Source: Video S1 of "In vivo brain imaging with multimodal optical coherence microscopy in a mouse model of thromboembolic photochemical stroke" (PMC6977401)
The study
The authors image the cortex of living, isoflurane-anaesthetised male C57BL mice through a cranial window. They inject the photoactive dye Bengal Rose (BR) and focus a 520 nm laser on a bifurcation of the middle cerebral artery to induce a photochemical stroke.

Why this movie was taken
To follow blood flow by depth in one mouse (which one is not stated). Top: label-free angiographic maps, where brightness reports signal from moving blood, mainly red cells. Frame colours match the plot: blue, 0-160 µm (mainly meningeal vessels); green, 160-320 µm (penetrating arterioles); orange, 320-640 µm (mainly capillaries). Large superficial vessels are masked out (black) in the deeper maps. Bottom: total signal per depth (%) against time; a vertical line marks the current time. BR is marked at -5 min, laser from 0 to 20 min; a 24 h point is also on the axis. One volume per 18 s; scanned area 1.1 x 1.1 mm (assumed for the maps; no scale bar).

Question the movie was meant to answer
Does the blood-flow signal change over time at each cortical depth, and do the depths differ?

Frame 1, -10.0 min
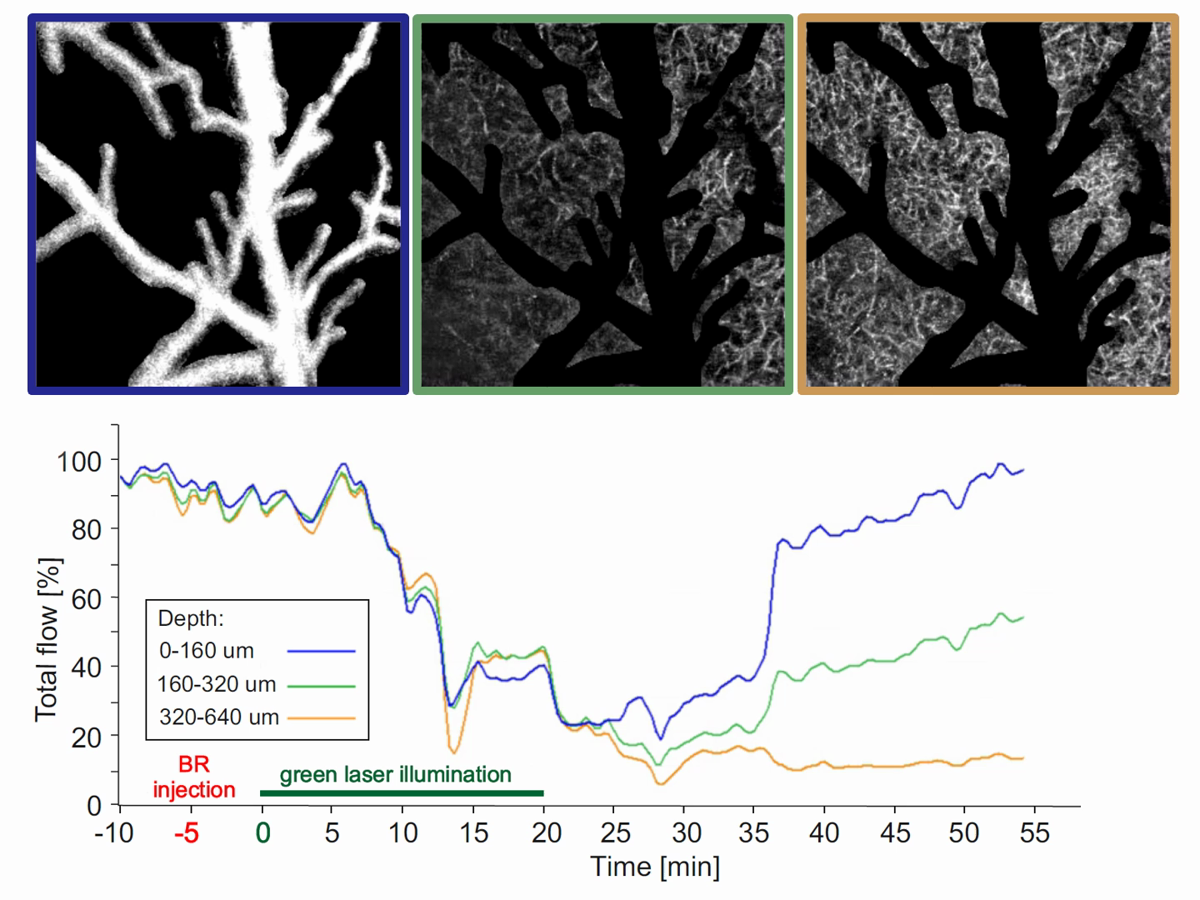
The cortex under this window is fed from its surface downward. Branches of the middle cerebral artery run through the meninges and send arterioles down at right angles, and these feed a dense capillary mesh where oxygen and glucose reach neurons and glia. Arterial muscle tone and links between surface arteries normally keep this supply steady, but each penetrating arteriole has few substitutes, so tissue below depends heavily on flow above.

The experiment will test that dependence. Bengal Rose excited by the laser is known to generate singlet oxygen, which injures endothelium and prompts platelets to aggregate, so a clot should form at the lit bifurcation.

Now, before dye or light, the cortex is perfused at every depth. Moving red cells fill the thick surface trunk and its side branches, and a fine capillary mesh shows between the masked vessels, most densely in the deepest map. All three depths start together at about 95% of the plot's scale, which is a relative flow signal rather than blood volume per minute. The intermediate layer gives weaker signal on the side away from the main trunk; because capillaries beneath it are clearly perfused, this probably reflects sparser vessels or uneven optical sensitivity rather than ischaemia.

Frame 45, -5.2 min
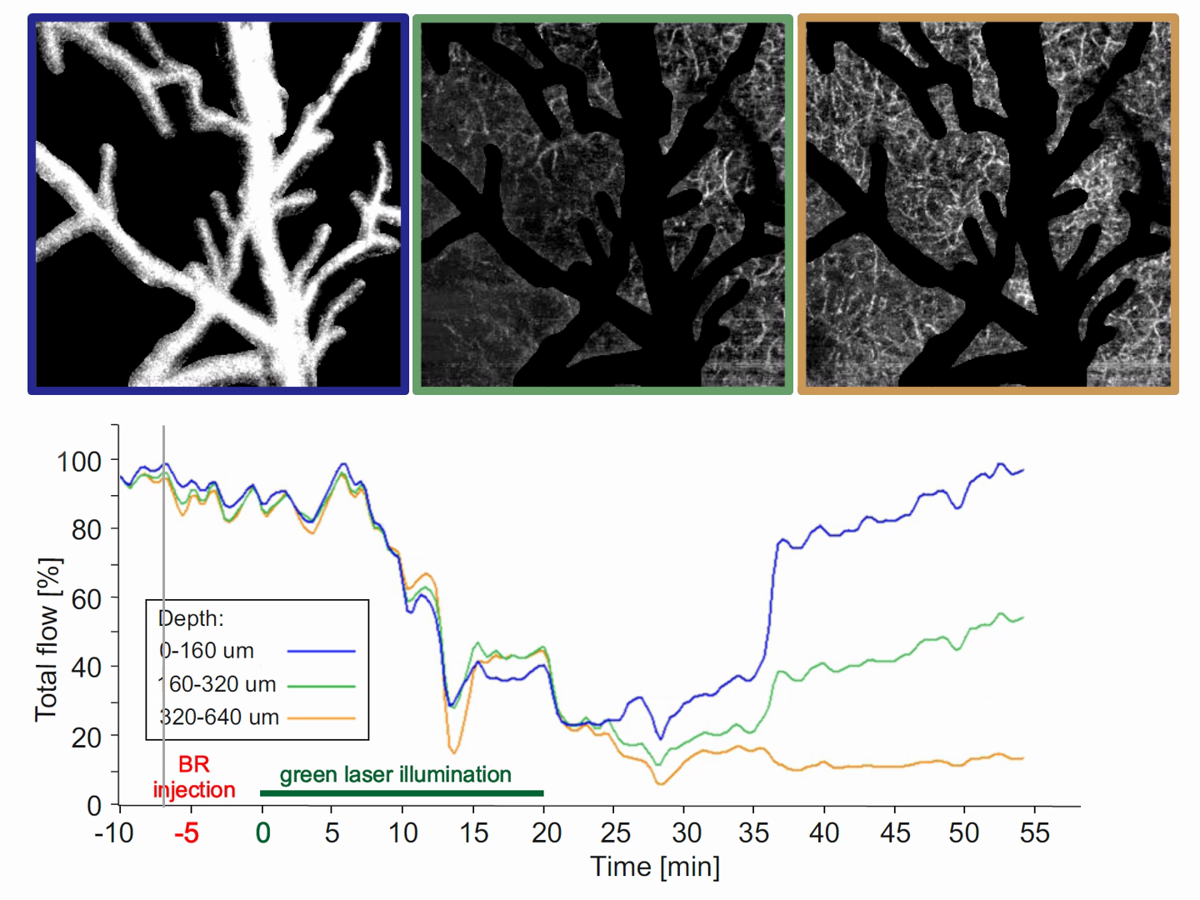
The cortex keeps its perfusion steady at all depths. The plot's time line stands near -6.8 min, so this is still baseline before the dye. The surface trunk and its branches carry moving red cells along the same paths, and the deeper meshes remain perfused. Individual capillary segments brighten and fade between volumes, but no territory loses its flow. Such flicker could come from red cells passing unevenly through narrow capillaries, although noise would look similar.

Total signal stays between about 92 and 99% and the three depths wander nearly together. A shared upstream influence, such as blood pressure or arteriolar tone under isoflurane, could do this, but so could movement of the brain or drift in signal strength. The horizontal streaks now crossing both deeper maps probably come from breathing or other motion, not new flow. This sets the natural variation: only a larger or sustained fall, or a split between depths, would suggest a clot.

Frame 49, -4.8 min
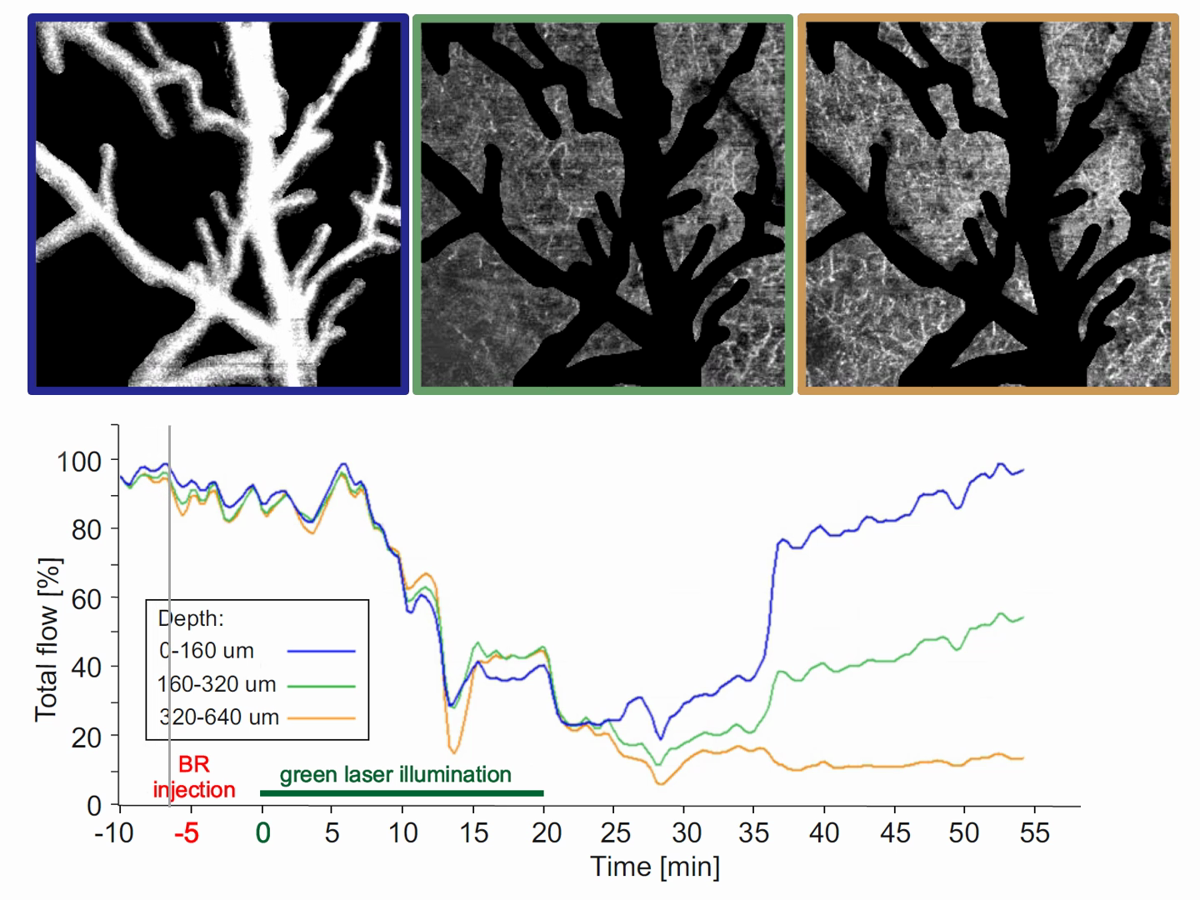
The cortex probably moves here rather than gaining flow. Within one volume, tissue between the capillaries brightens across both deeper maps, with horizontal streaks, while some capillary segments sink into the haze. Real hyperaemia would be expected to brighten the vessels themselves, whereas movement of the whole tissue makes even static neuropil register as moving. Total signal does not jump to match: at the plot's time line, near -6.5 min, all three depths are just starting a dip of a few percent, within the baseline wander.

A breath, a change in anaesthetic depth or handling for the coming dye injection could cause such movement, but the frames cannot separate these. The meningeal vessels look undisturbed, but this does not show that the surface stayed still: motion streaks reach the meningeal map one volume (about 18 s) after the deeper maps, so it still shows the moment before. Capillaries stay traceable where the haze is thinner, so no territory has visibly lost supply. This is still before the laser, so no photochemical clotting is expected.

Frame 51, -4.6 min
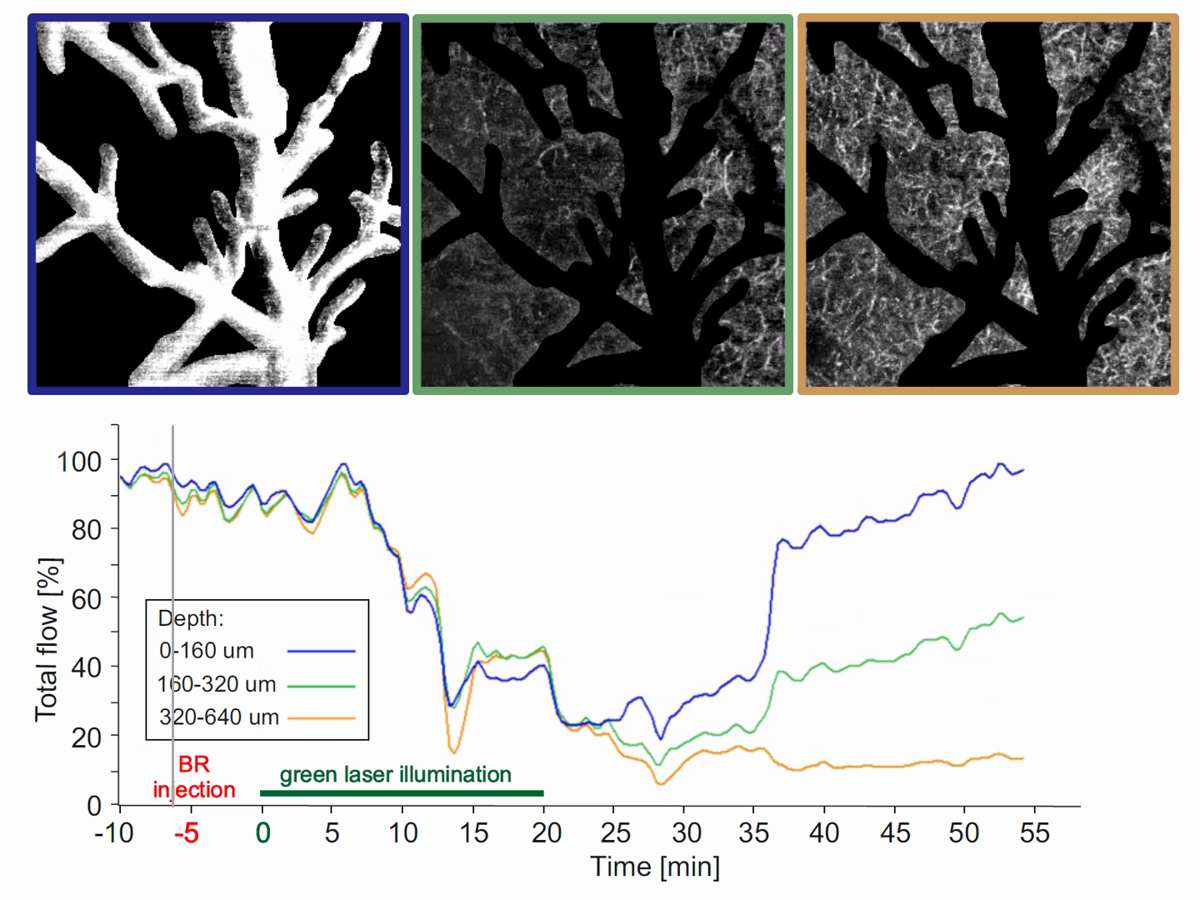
The capillary bed was still perfused beneath the haze: as it clears within about a volume, fine branching segments stand out again in both deeper maps. So brief a reversal supports the earlier reading of tissue movement over a surge in flow.

The same movement probably now reaches the meningeal map, which trails the deeper maps by one volume. The network stays connected, but its signal becomes uneven: several short side branches and one margin of the main trunk fade, while other edges fill out to a sharp cut, and total brightness rises by about 15%. Movement against the fixed vessel mask would mimic thinning in this one-sided way. Slower flow or a change in arteriolar tone could also dim small branches, but would not sharpen and brighten their neighbours in the same volume.

Total signal is slipping by a few percent at all three depths together, still within baseline wander. The plot's line is near -6.3 min, before the marked dye injection and well before the laser, so photochemical clotting cannot explain the fading.

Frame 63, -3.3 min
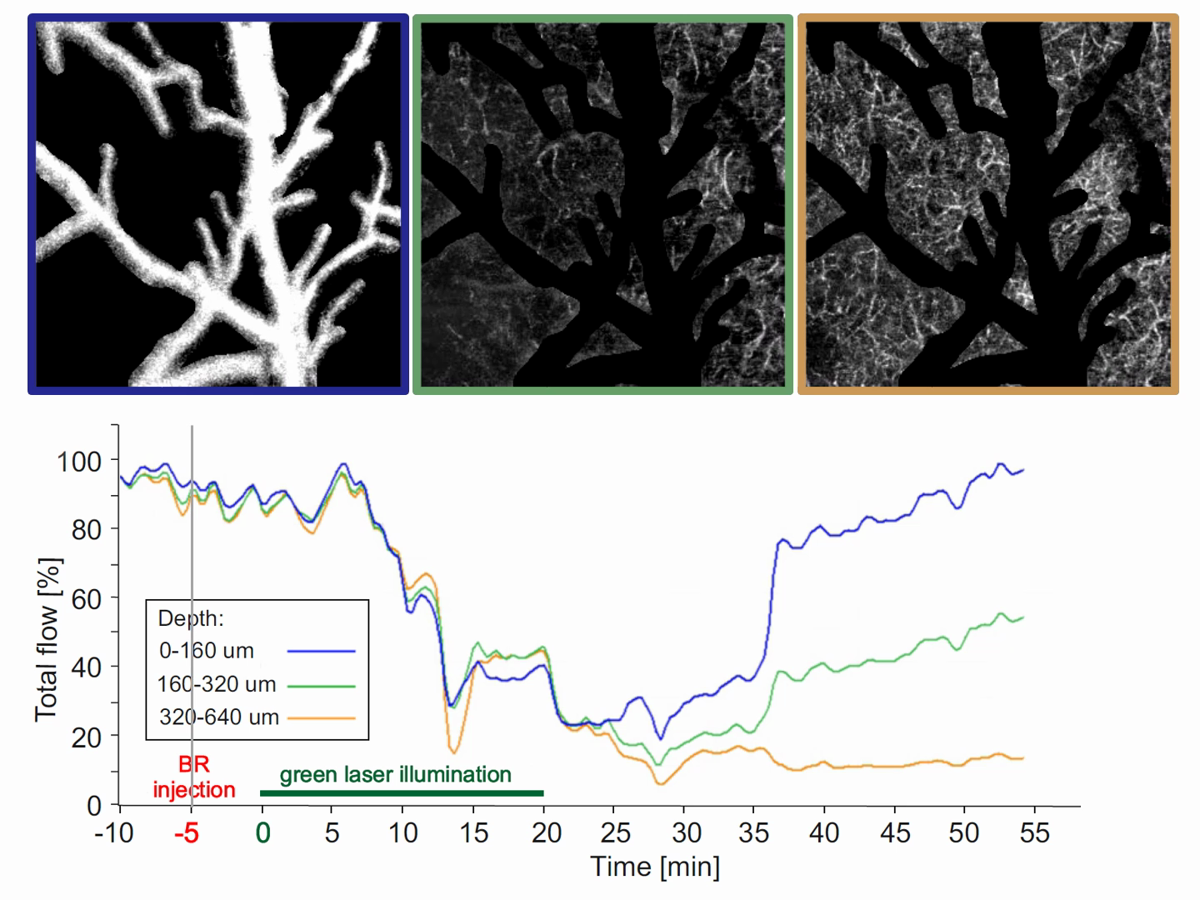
The cortex reaches the marked dye injection with every depth still perfused. The meningeal vessels again carry signal symmetrically: the faded side branches and trunk margin refill abruptly between two volumes, edges become soft on both sides, and the pattern then holds. Such a sudden, joint return fits the brain settling back into register with the mask, and argues against arteriolar constriction or slowed flow as the cause of the fading.

Total signal bottoms near -5.6 min, lowest in the capillary layer (about 84%, against 92% in the meninges), then partly recovers at all three depths. Because the surface vessels had already realigned by then, displacement alone does not readily explain this trough. A brief fall in perfusion pressure is possible, as is weaker optical signal at depth.

The time line now stands at about -5 min. Bengal Rose circulating in plasma would not itself show in this label-free signal, and without the laser it should cause little photochemical injury. Capillaries remain traceable in both deeper layers, with no sign of clotting.

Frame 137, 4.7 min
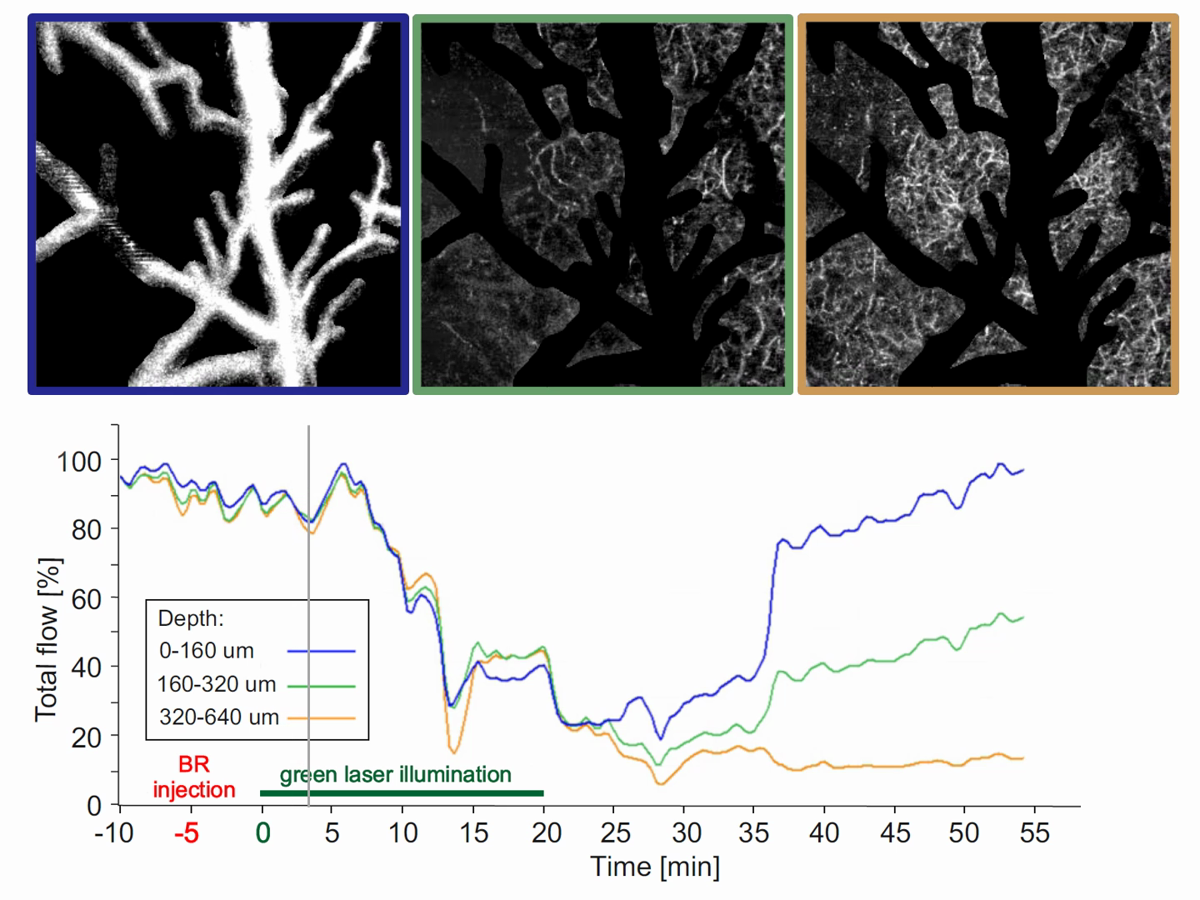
The cortex now shows its first local loss of blood flow, about 3.3 min into illumination by the plot's time line. All meningeal vessels still carried signal at laser onset. By about 2 min the outer end of the left-hand branch had begun to dim; a short inner stretch then failed and refilled, and by 3.3 min the signal is faint and striped along this branch either side of its outer fork, while the fork's lower arm stays filled. A side twig fades too.

Endothelial injury with platelet clotting near the fork is the likely cause; spasm could add to it. Stripes suggest that flow in a partly blocked vessel starts and stops, perhaps with the heartbeat, as scan lines are acquired in turn. Motion would not spare the other branches.

Below, capillaries above this branch fall to about half of their baseline signal, whereas the neighbouring central bed stays near baseline, probably through other feeders. Totals near 80% remain close to baseline wander, so averaging hides this regional ischaemia.

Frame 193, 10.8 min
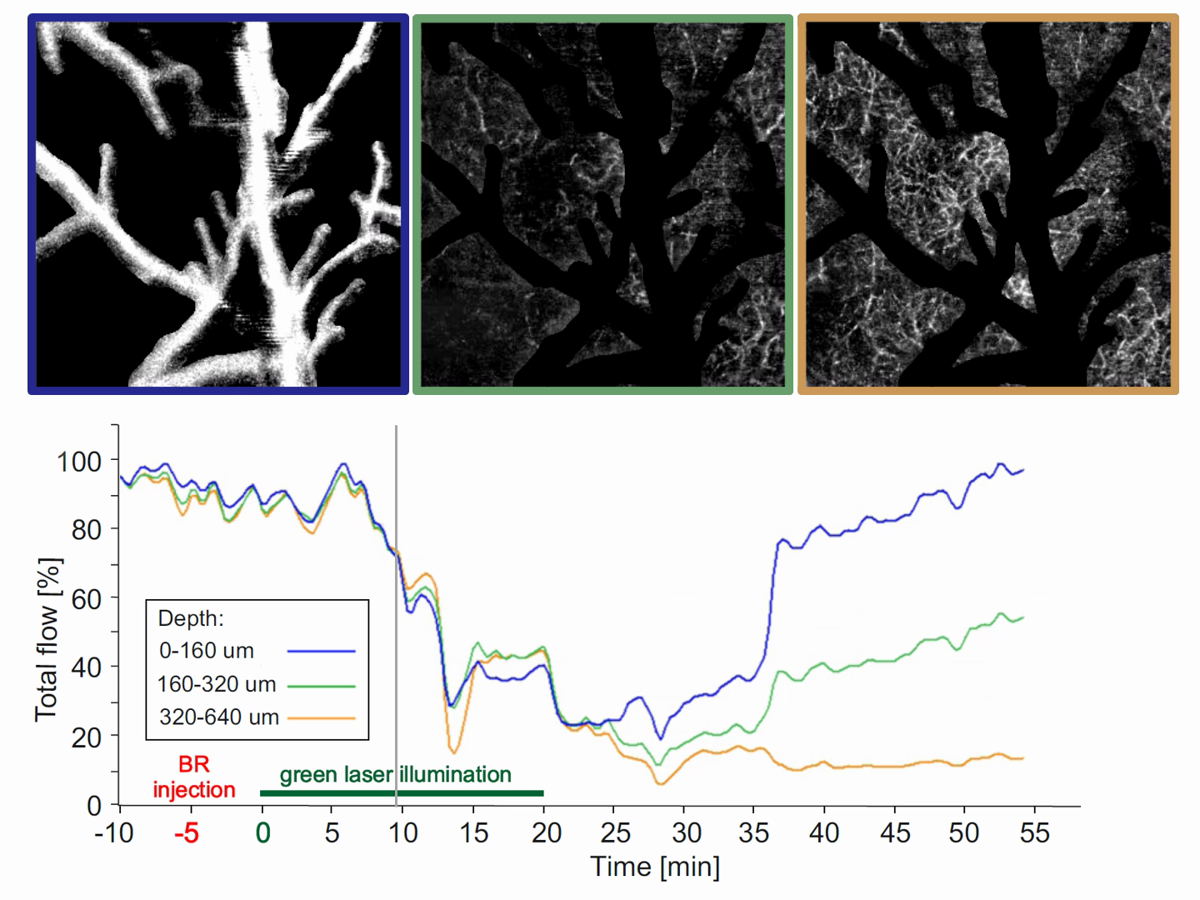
The left territory regains flow after about 3 min, while other links to the trunk fail. The striped, low-flow stretch shifts along the left branch: its outer part refills first, then the part inside the fork. The direct link to the trunk empties near 4 min, refills and fades more than once, and from about 7 min stays nearly empty apart from one volume disturbed by movement. Capillaries follow: those above the branch recover while those below it dim, the upper bed dips once more near 5 min, then both return to baseline by about 6 min. So quick a return weakens my earlier reading of a fixed clot near the fork. Colliding supplies probably left slow flow there, and surviving connections then took over, perhaps reversing flow; this map does not show direction. A moving or dissolving platelet clot is also possible, and better explains the flickering link.

From about 8.5 min, the upper-left link fades and the upper-right branch becomes striped at its origin, as capillaries beside it dim. Spreading clotting is likely, with spasm possible. Totals rebound to 95-99%, then fall together to about 73%, now below baseline wander.

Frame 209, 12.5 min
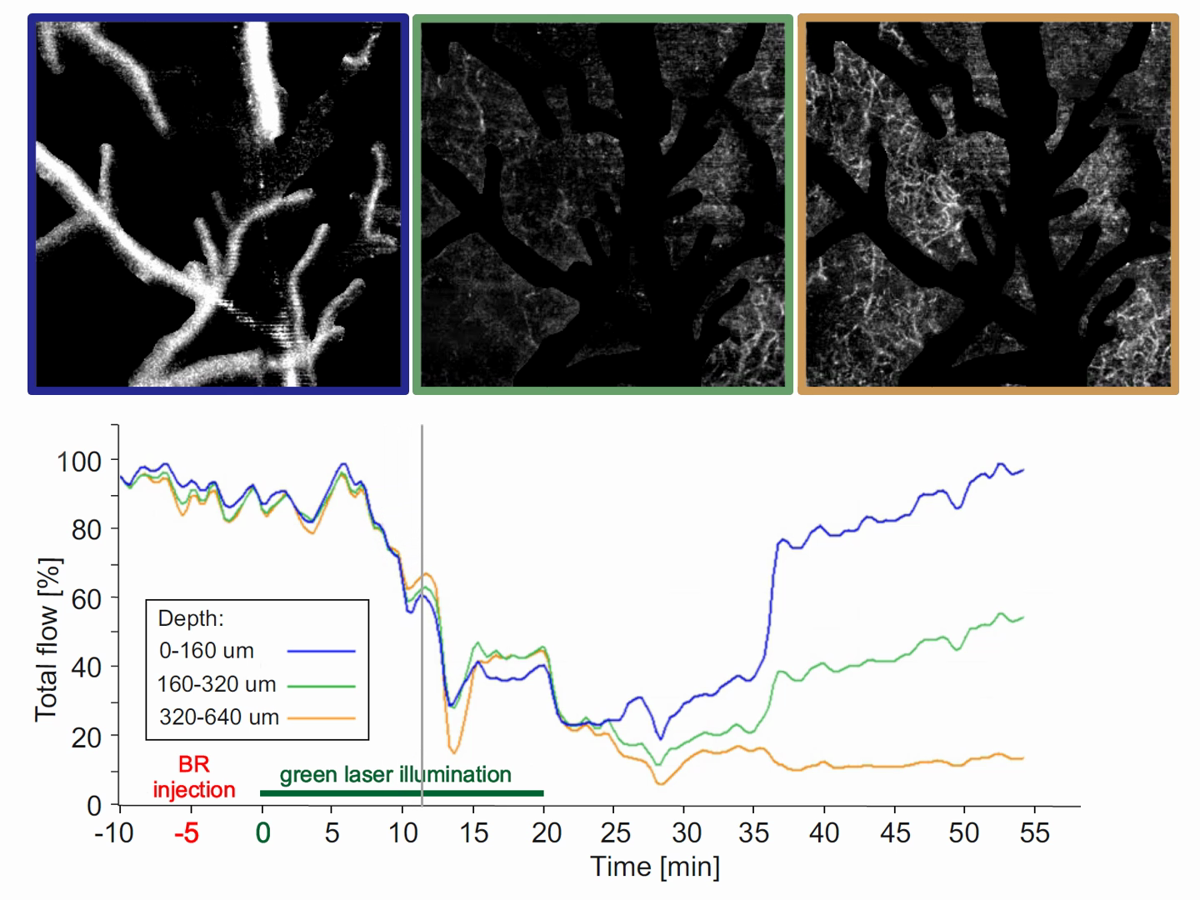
The main meningeal trunk now loses through-flow along its middle. On the plot's clock, the right-hand branch detaches from the trunk by about 10 min, as the upper-right branch fades; it rejoins briefly near 10.7 min, then detaches again. Near 10.4 min the trunk itself becomes narrow and striped, refills by about 10.9 min, then is nearly empty by 11.4 min, ending in an abrupt stump above. Such reversible failure suggests an unstable platelet clot that blocks, gives way and re-forms; spasm may contribute, and the empty stretch could hold stationary red cells.

Thin vessels stay filled across the empty trunk: one joins the left branch to a twig on the far side, and another joins the lower trunk to a second twig. They could be collaterals now carrying rerouted flow, or small vessels that always crossed over the trunk and were hidden by its signal; a flat map cannot separate these.

The capillary wedge between trunk and left branch goes dark beside the trunk, while much of the left bed stays perfused. Totals dip to 56-63%, then edge up to 60-67%, highest in the capillary layer, so this surface vessel is partly bypassed for now.

